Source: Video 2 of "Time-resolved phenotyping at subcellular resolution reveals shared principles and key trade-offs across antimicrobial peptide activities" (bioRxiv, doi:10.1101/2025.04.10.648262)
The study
The authors film single Escherichia coli cells exposed to various antimicrobial peptides to time growth changes, permeabilization of the outer and inner membranes, and effects inside the cell.

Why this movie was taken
It is an example cell for the peptide indolicidin (2X MIC). Strain CJW7845, immobilized in a microwell at 37°C, carries free mScarlet-I in the periplasm (magenta; often enriched at poles) and free mTagBFP2 in the cytoplasm (cyan). SYTOX Green (50 nM, added with the peptide) is a membrane-impermeant dye that fluoresces on nucleic acids. Top row: phase contrast, mScarlet-I, mTagBFP2, and SYTOX Green at low and high display range (DR). Bottom row: cell length and fluorescence over time. Yellow line: cell outline, presumably the segmentation mask. The red dashed line, near 20 min, is probably peptide addition; a grey dotted line is unexplained. Wide-field, 1 frame per min, clock 00:15 to 01:59 (h:min). Scale bar length not stated.

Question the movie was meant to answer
Do growth and the signals from the periplasm, cytoplasm and dye change after peptide addition, and if so, when and how?

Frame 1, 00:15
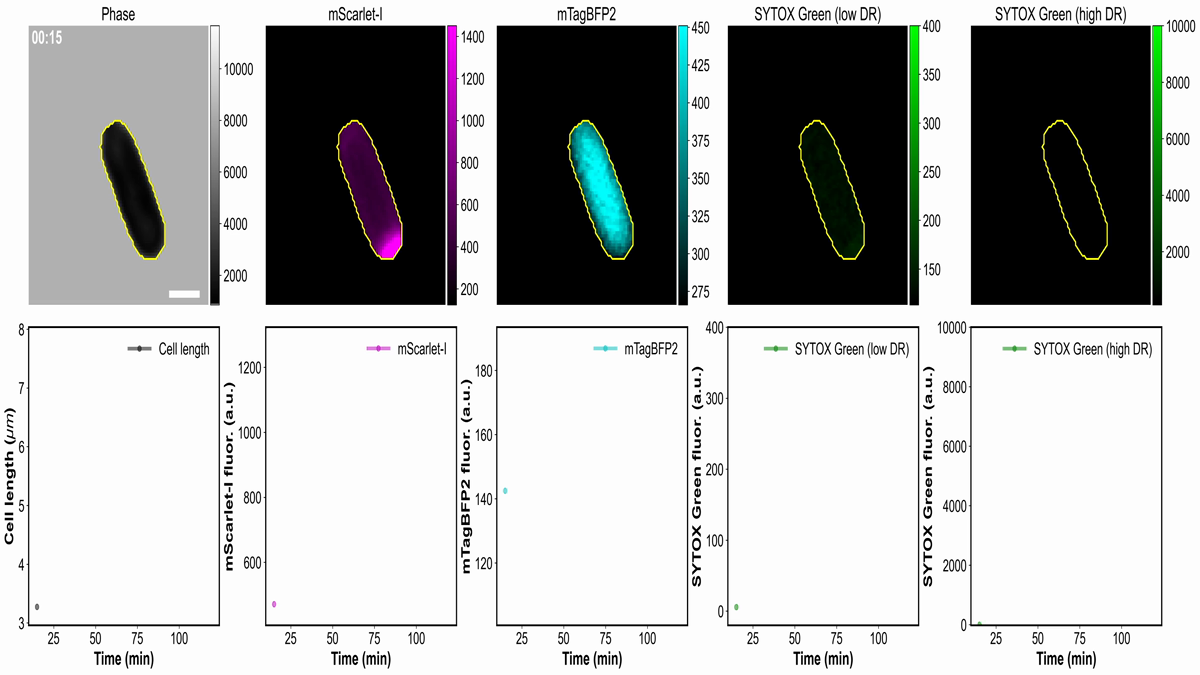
This *E. coli* cell is a set of nested compartments. An outer membrane, with lipopolysaccharide on its outer face, encloses the periplasm and its thin peptidoglycan wall, and the inner membrane encloses the cytoplasm and nucleoid. Growth requires wall synthesis, turgor and an inner membrane that holds its proton gradient. Indolicidin is a short, cationic, tryptophan-rich peptide. In other work it binds lipopolysaccharide, inserts into or crosses membranes and binds DNA (PMC6801614), so the cell could fail at the envelope, inside, or both. The reporters separate these routes. Loss of mScarlet-I from the cell would indicate an outer-membrane breach. Loss of mTagBFP2 would need both membranes open to protein, while a reporter crossing between periplasm and cytoplasm would indicate an inner-membrane breach alone. SYTOX Green would report a path for a small dye to nucleic acids.

Before the probable peptide addition near 20 min, both compartments hold their proteins. The cell is a phase-dark rod about 3.3 µm long with no evident constriction, as expected for dense, retained cytoplasm. mTagBFP2 fills the interior, while mScarlet-I lines the cell weakly, slightly brighter at its edges than along its axis, and concentrates at one pole, where mTagBFP2 fades, probably because the periplasm is wider there. SYTOX Green is near zero, but the dye arrives with the peptide, so this sets only a baseline. One time point cannot show growth.

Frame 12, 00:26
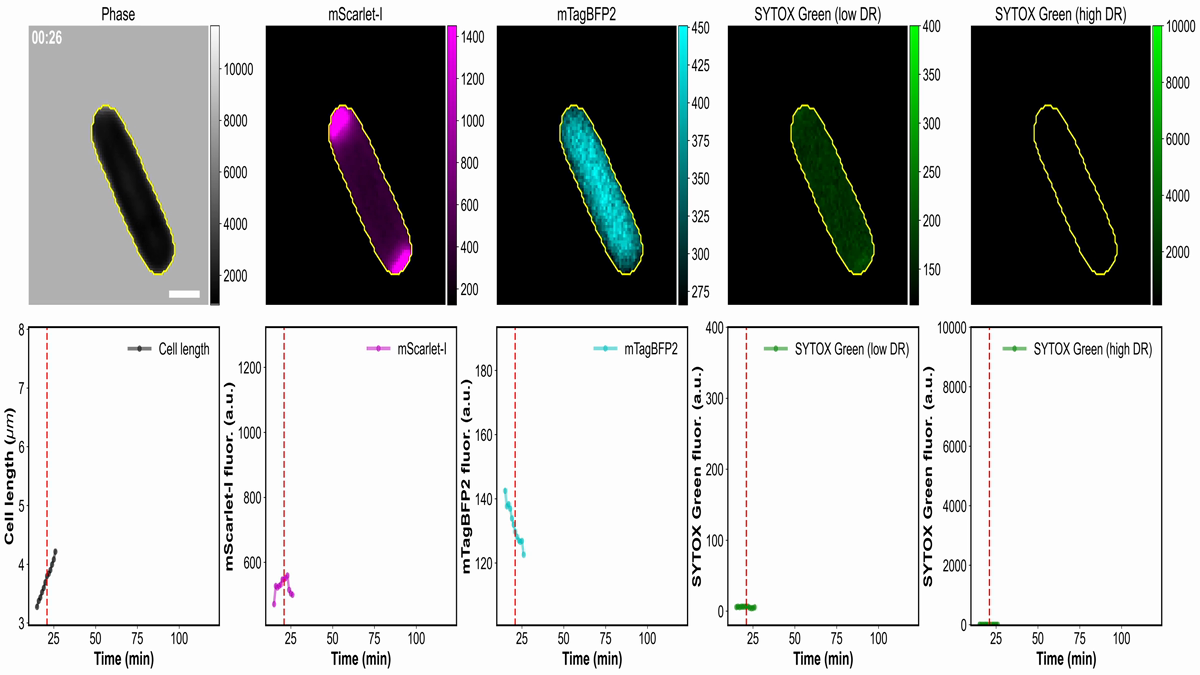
The cell grows through the first minutes of exposure, so indolicidin has not yet stopped wall synthesis or collapsed the turgor and energy supply that support it. The raw SYTOX Green image steps up between 00:22 and 00:23, so the dye, and the peptide added with it, probably reached the cell then, just after the dashed line at about 21 min. Length rises from about 3.3 to 4.2 µm in 11 min, a doubling time near 32 min if exponential, with no slowing after that step.

Periplasmic mScarlet-I gathers at the second pole from about 19 min, before the dye arrives, while the pool at the first pole shrinks and then partly recovers. The peptide therefore did not start it. This exchange suggests that the cytoplasm shifts lengthwise inside its envelope, opening periplasm at one end and closing it at the other. Mean mScarlet-I dips from about 555 to 500 as the dye arrives, but over the whole cell the signal falls only about 3%. Growth dilution explains most of the dip, so it is not evidence of substantial outer-membrane leakage.

Mean mTagBFP2 falls from about 142 to 124, also beginning beforehand, yet its whole-cell total rises. Growth is therefore diluting it; a growing cell in the same study shows a similar fall before its own peptide (cecropin A) is added. The background-corrected SYTOX Green trace stays flat, so the envelope still keeps the dye from nucleic acids.

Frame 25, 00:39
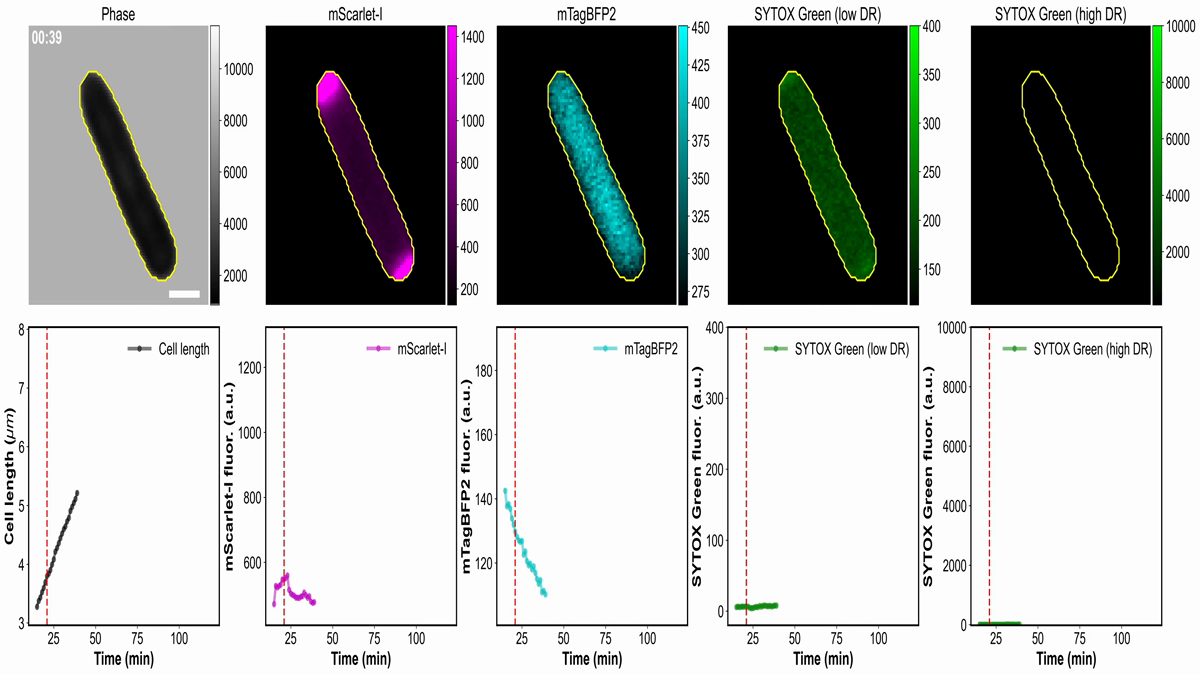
The cell keeps elongating for about 18 min past the probable peptide addition, so wall synthesis and turgor still work, but proportional growth may be easing. Length rises from about 4.2 to 5.2 µm, nearly the same absolute rate as before. If growth is exponential, this implies a doubling time near 42 min instead of 32. That could be an early peptide effect, but one cell cannot exclude normal near-linear growth. No constriction is visible.

Both compartments still retain protein. Mean mTagBFP2 falls about 10% (122 to 110) while length increases 24%; at constant width, its total therefore rises slightly. This favours growth outpacing synthesis or maturation over leakage or net bleaching. Mean mScarlet-I slips from about 500 to 475, also less than dilution alone predicts, and both polar pools persist.

SYTOX Green remains near baseline, its trace rising only a few units. Bulk dye entry has not begun, though a very small leak or dye background cannot be separated.

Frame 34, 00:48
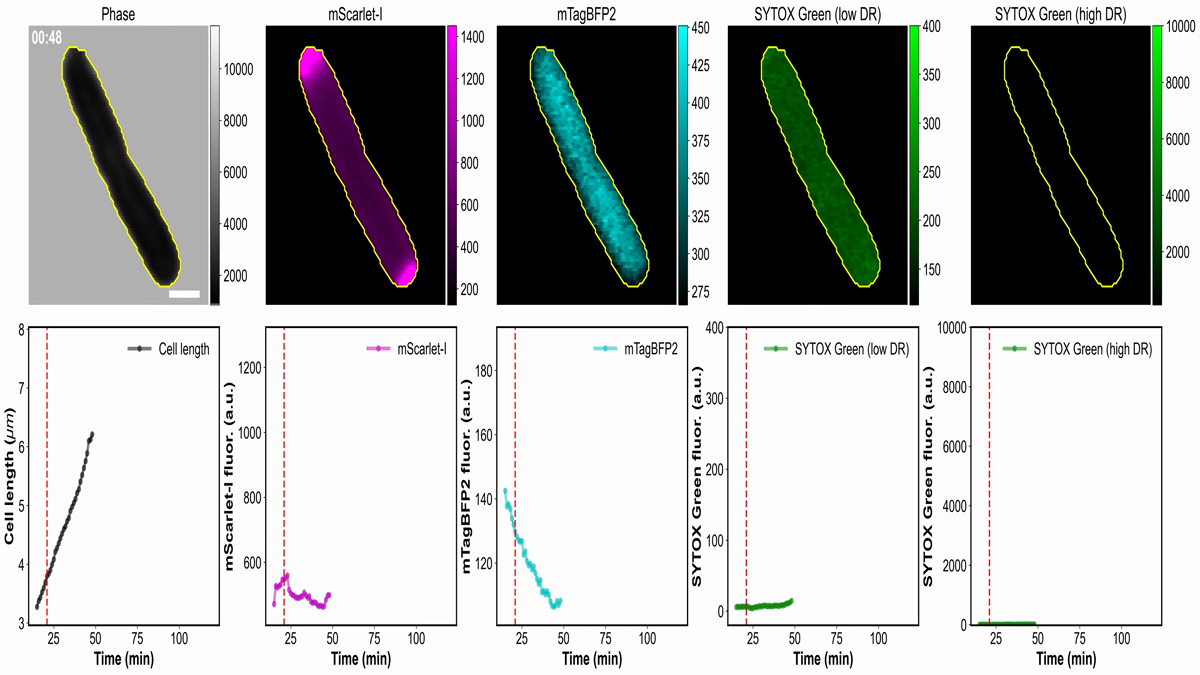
The cell keeps growing while its periplasm begins to rearrange, about 25 min after the peptide probably arrived. Length rises from about 5.2 to 6.2 µm, a doubling time near 35 min if exponential, although the outlined area doubles more slowly, near 40 min, as the cell narrows slightly. A shallow, mostly one-sided indentation appears near midcell from about 43 min; it could be early constriction or a slight bend.

Between about 45 and 47 min, mScarlet-I spreads along the cell body as its polar pools shrink, and its mean rises from about 470 to 500, so the outer membrane still holds this protein. It remains slightly brighter at the cell edges than along the axis, as before, whereas mTagBFP2 is brightest along the axis. That fits redistribution within the periplasm around the cytoplasm, not entry into it. mTagBFP2 stops falling near 107, so there is no bulk loss of it. SYTOX Green edges up to about 15, a rise too large to be spillover from the small mScarlet-I change. It is consistent with a small early leak or more dye binding to the envelope, but far from flooding the nucleoid.

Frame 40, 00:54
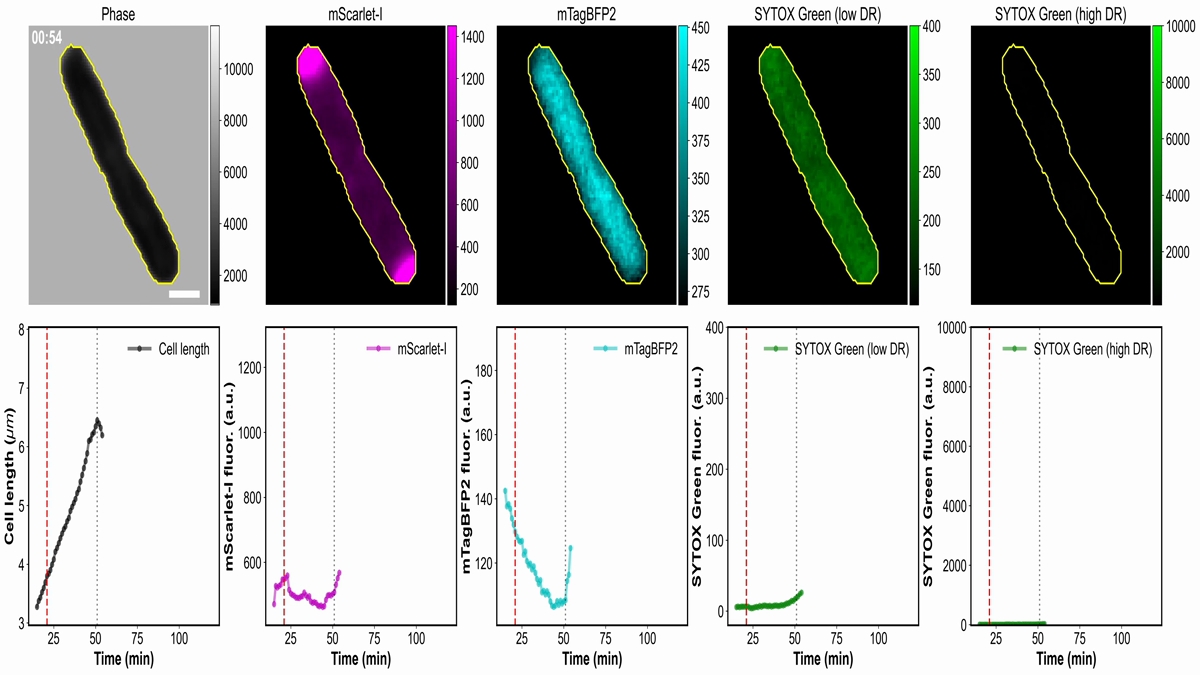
Growth slows and then stops, and the cell begins to shrink, about 28 to 30 min after the peptide probably arrived. Elongation had already eased to about 0.075 µm/min between 47 and 51 min, against about 0.12 just before. That is a doubling time near 60 min, the slowest proportional growth so far, and it began as mScarlet-I spread and SYTOX Green started to climb. Length peaks at about 6.45 µm at 51 min, then falls to about 6.2 by 54. The grey dotted line sits at that peak, so it probably marks growth arrest. A stretched wall that recoils suggests falling turgor, perhaps because indolicidin lets ions and small solutes leak from the cytoplasm.

The cytoplasm brightens in mTagBFP2 (mean 108 to 125), while mScarlet-I refills larger polar pools and dims slightly along the body, still brighter at the edges than along the axis. The cytoplasm has probably drawn back from the poles, widening the periplasm there. Mean mScarlet-I rises too, from about 500 to 570, so neither compartment is losing protein in bulk. The outline shrinks by about 6% after its peak, too little to explain both rises; maturation or focus may contribute.

SYTOX Green roughly doubles, to about 27, a faint, accelerating rise consistent with slight dye entry. Arrest therefore precedes any major inner-membrane breach to the dye.

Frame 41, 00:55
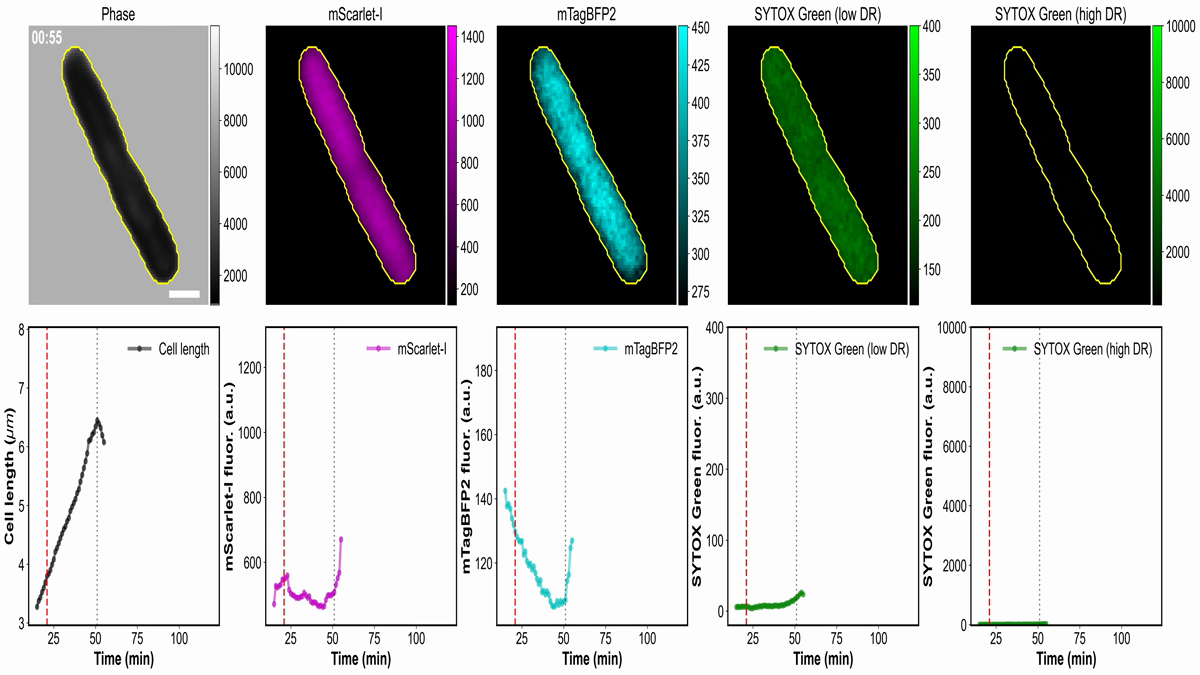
The inner membrane has probably opened enough to let periplasmic protein into the cytoplasm, about 4 min after growth arrest. Within one minute, mScarlet-I leaves both polar pools and fills the cell body almost evenly from end to end. Across the cell its profile inverts: until now slightly brighter at the edges, it is now about a quarter dimmer there than along the axis, close to the profile of cytoplasmic mTagBFP2. A filled interior explains this well. Collapse of the polar spaces with spreading around the cytoplasm could empty the poles but should have left the edges brighter.

The outer membrane still holds mScarlet-I, whose mean jumps from about 570 to 670. Shrinkage from about 6.2 to 6.1 µm is too small to explain this, and a one-minute jump is too fast for chromophore maturation. Light from an edge-hugging shell is partly lost outside the outline, so the move inward may itself raise the mean. A pH change should add little, because mScarlet-I has a pKa near 5.4 (PMC7001971).

mTagBFP2 is not lost (about 125 to 127) and still fades toward the poles, so free two-way mixing is not evident, although the periplasm offers it little volume to enter. SYTOX Green stays near 25. If the inner membrane has opened, the outer membrane probably still limits dye entry, or staining lags behind the breach.

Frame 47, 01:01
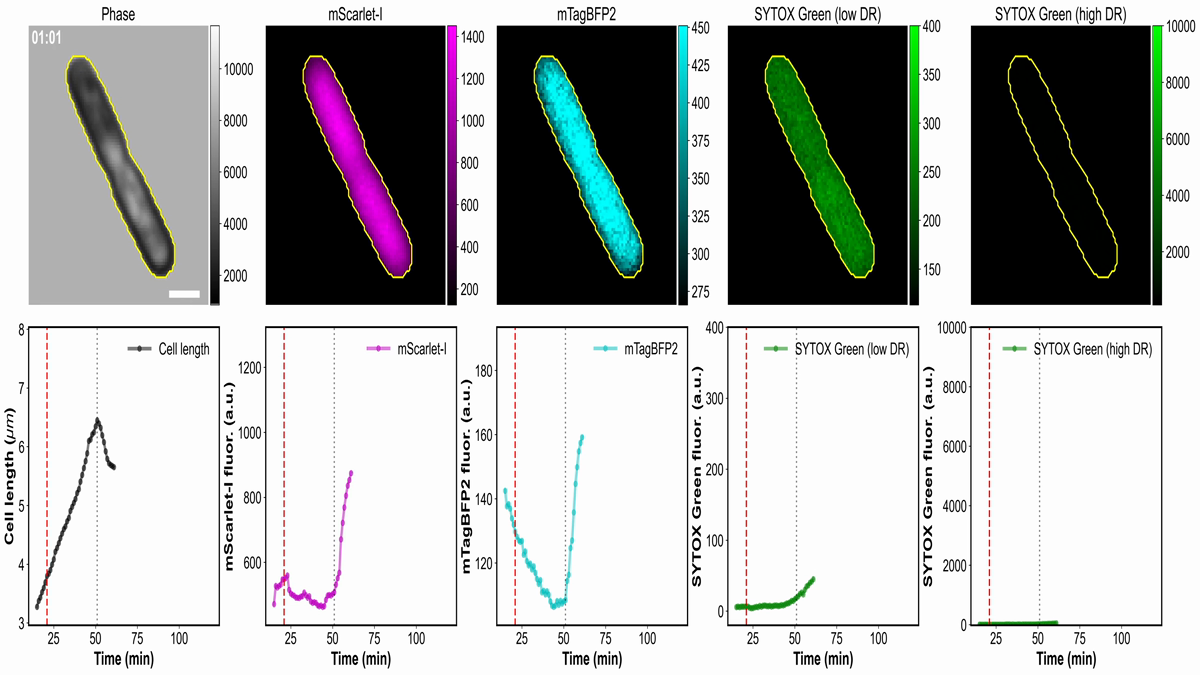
The cytoplasm changes its optical density and its nucleic acids begin to stain faster, just after mScarlet-I entered. From 00:56 the dark interior turns paler, first along the midcell axis and then in patches toward both poles. Loss of solutes and other dry mass smaller than the reporters is one reading. However, a cecropin A-treated cell in the same study stays phase-dark after losing both reporter proteins, so open membranes alone do not produce this. Condensation, or peptide binding throughout the cytoplasm, could also alter phase contrast. Length falls quickly from about 6.05 to 5.7 µm by 58 to 59 min, then nearly levels at 5.65, as if a stretched wall has relaxed after turgor loss. The midcell waist persists without dividing.

mScarlet-I stays concentrated along the axis and its polar pools do not re-form, supporting lasting entry into the cytoplasm. Both proteins are retained: mean mScarlet-I rises from about 670 to 875 and mTagBFP2 from 127 to 160. The cell's outline shrinks by about 9%, which accounts for only part of this; whole-cell signal also rises. Continued maturation, optical changes as the interior pales, or focus may contribute.

SYTOX Green climbs from about 25 to 45, near 3 units per minute, its fastest rate so far and nearly twice that before mScarlet-I moved. This supports an inner-membrane opening, although bulk nucleic-acid staining still lags it.

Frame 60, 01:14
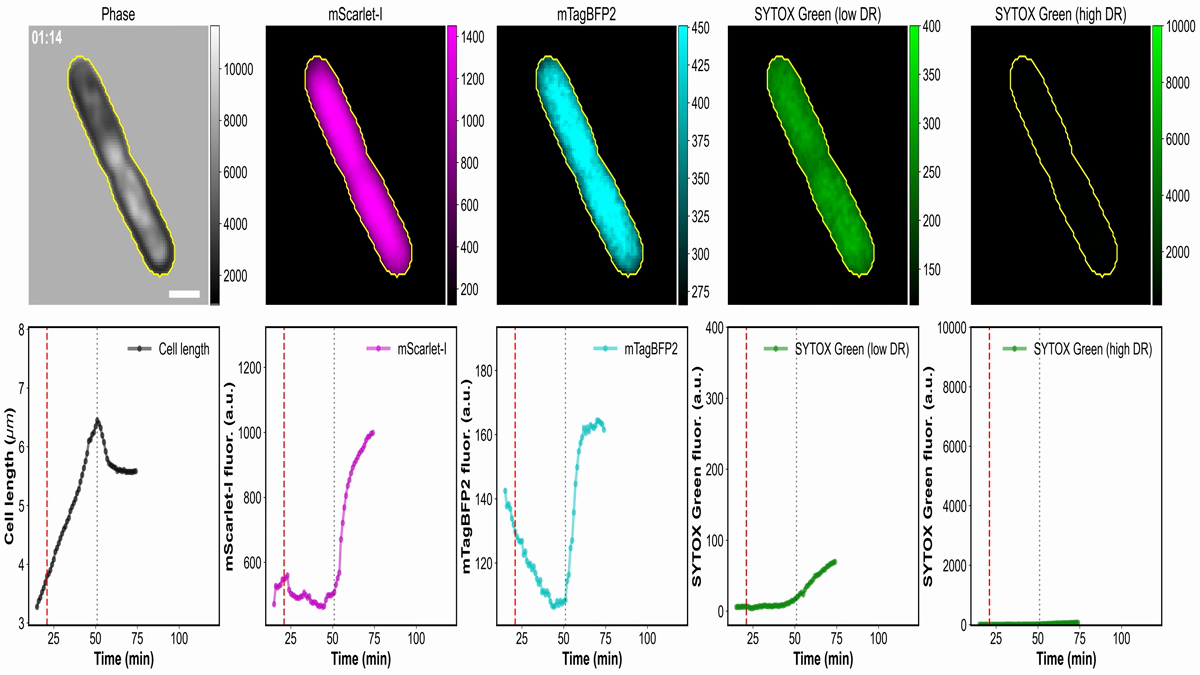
The cell has settled into a growth-arrested, probably deflated state whose envelope still holds protein and admits little dye. Length only slips from about 5.65 to 5.6 µm, so wall recoil is essentially complete and growth does not recover. The shallow waist does not deepen. The pale patches stay in place but the interior becomes about a quarter brighter in phase, so whatever alters its optical density is slowing, not finished.

The two reporters now diverge. Mean mTagBFP2 levels off near 162 to 165 from about 63 min, while mScarlet-I keeps climbing at a slowing rate, from about 875 to 1000. With size nearly constant, shrinkage cannot explain this continued rise. Maturation of already-made mScarlet-I may contribute, but the rise slows with a half-time near 6 min, much shorter than the reported maturation half-time of about 36 min (PMC7001971), so another cause is likely involved. Neither protein shows bulk loss.

SYTOX Green rises from about 45 to 70, at less than 2 units per minute against about 3 just before, so the burst of entry that followed mScarlet-I relocation has eased. Its signal grows steadily more axial, as expected for dye inside the cell. The outer membrane probably still limits dye supply, although a partly intact inner membrane or peptide competing for nucleic acids could also restrain staining.

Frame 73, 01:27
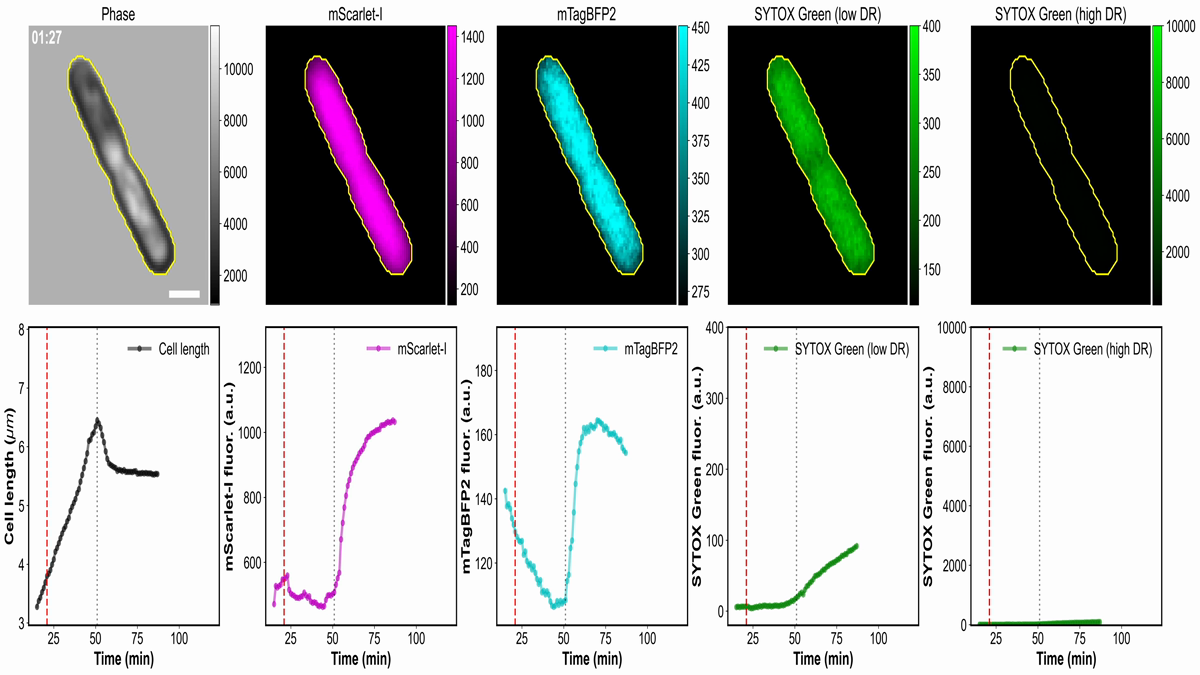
The arrested cell remains a slow, partial leak rather than an open one, and its cytoplasmic reporter now begins to fade. Mean mTagBFP2 drops from about 162 to 154, continuing a decline from a peak near 165 at about 70 min. Growth can no longer dilute it, since length barely changes (about 5.6 to 5.53 µm). Bleaching no longer balanced by synthesis or maturation probably explains the fall, but slow leakage or degradation is possible.

mScarlet-I, similar in size, still rises from about 1000 to 1035 and flattens, as expected if a maturing pool is running out. This argues against bulk escape of both proteins through the outer membrane, although continued maturation could hide a small loss.

SYTOX Green climbs steadily from about 70 to 92, brighter in the two cell halves than at the waist. That may reflect two nucleoid regions or simply the thinner waist. Dye access or binding therefore remains restricted, with no new breach; the phase pattern hardly changes.

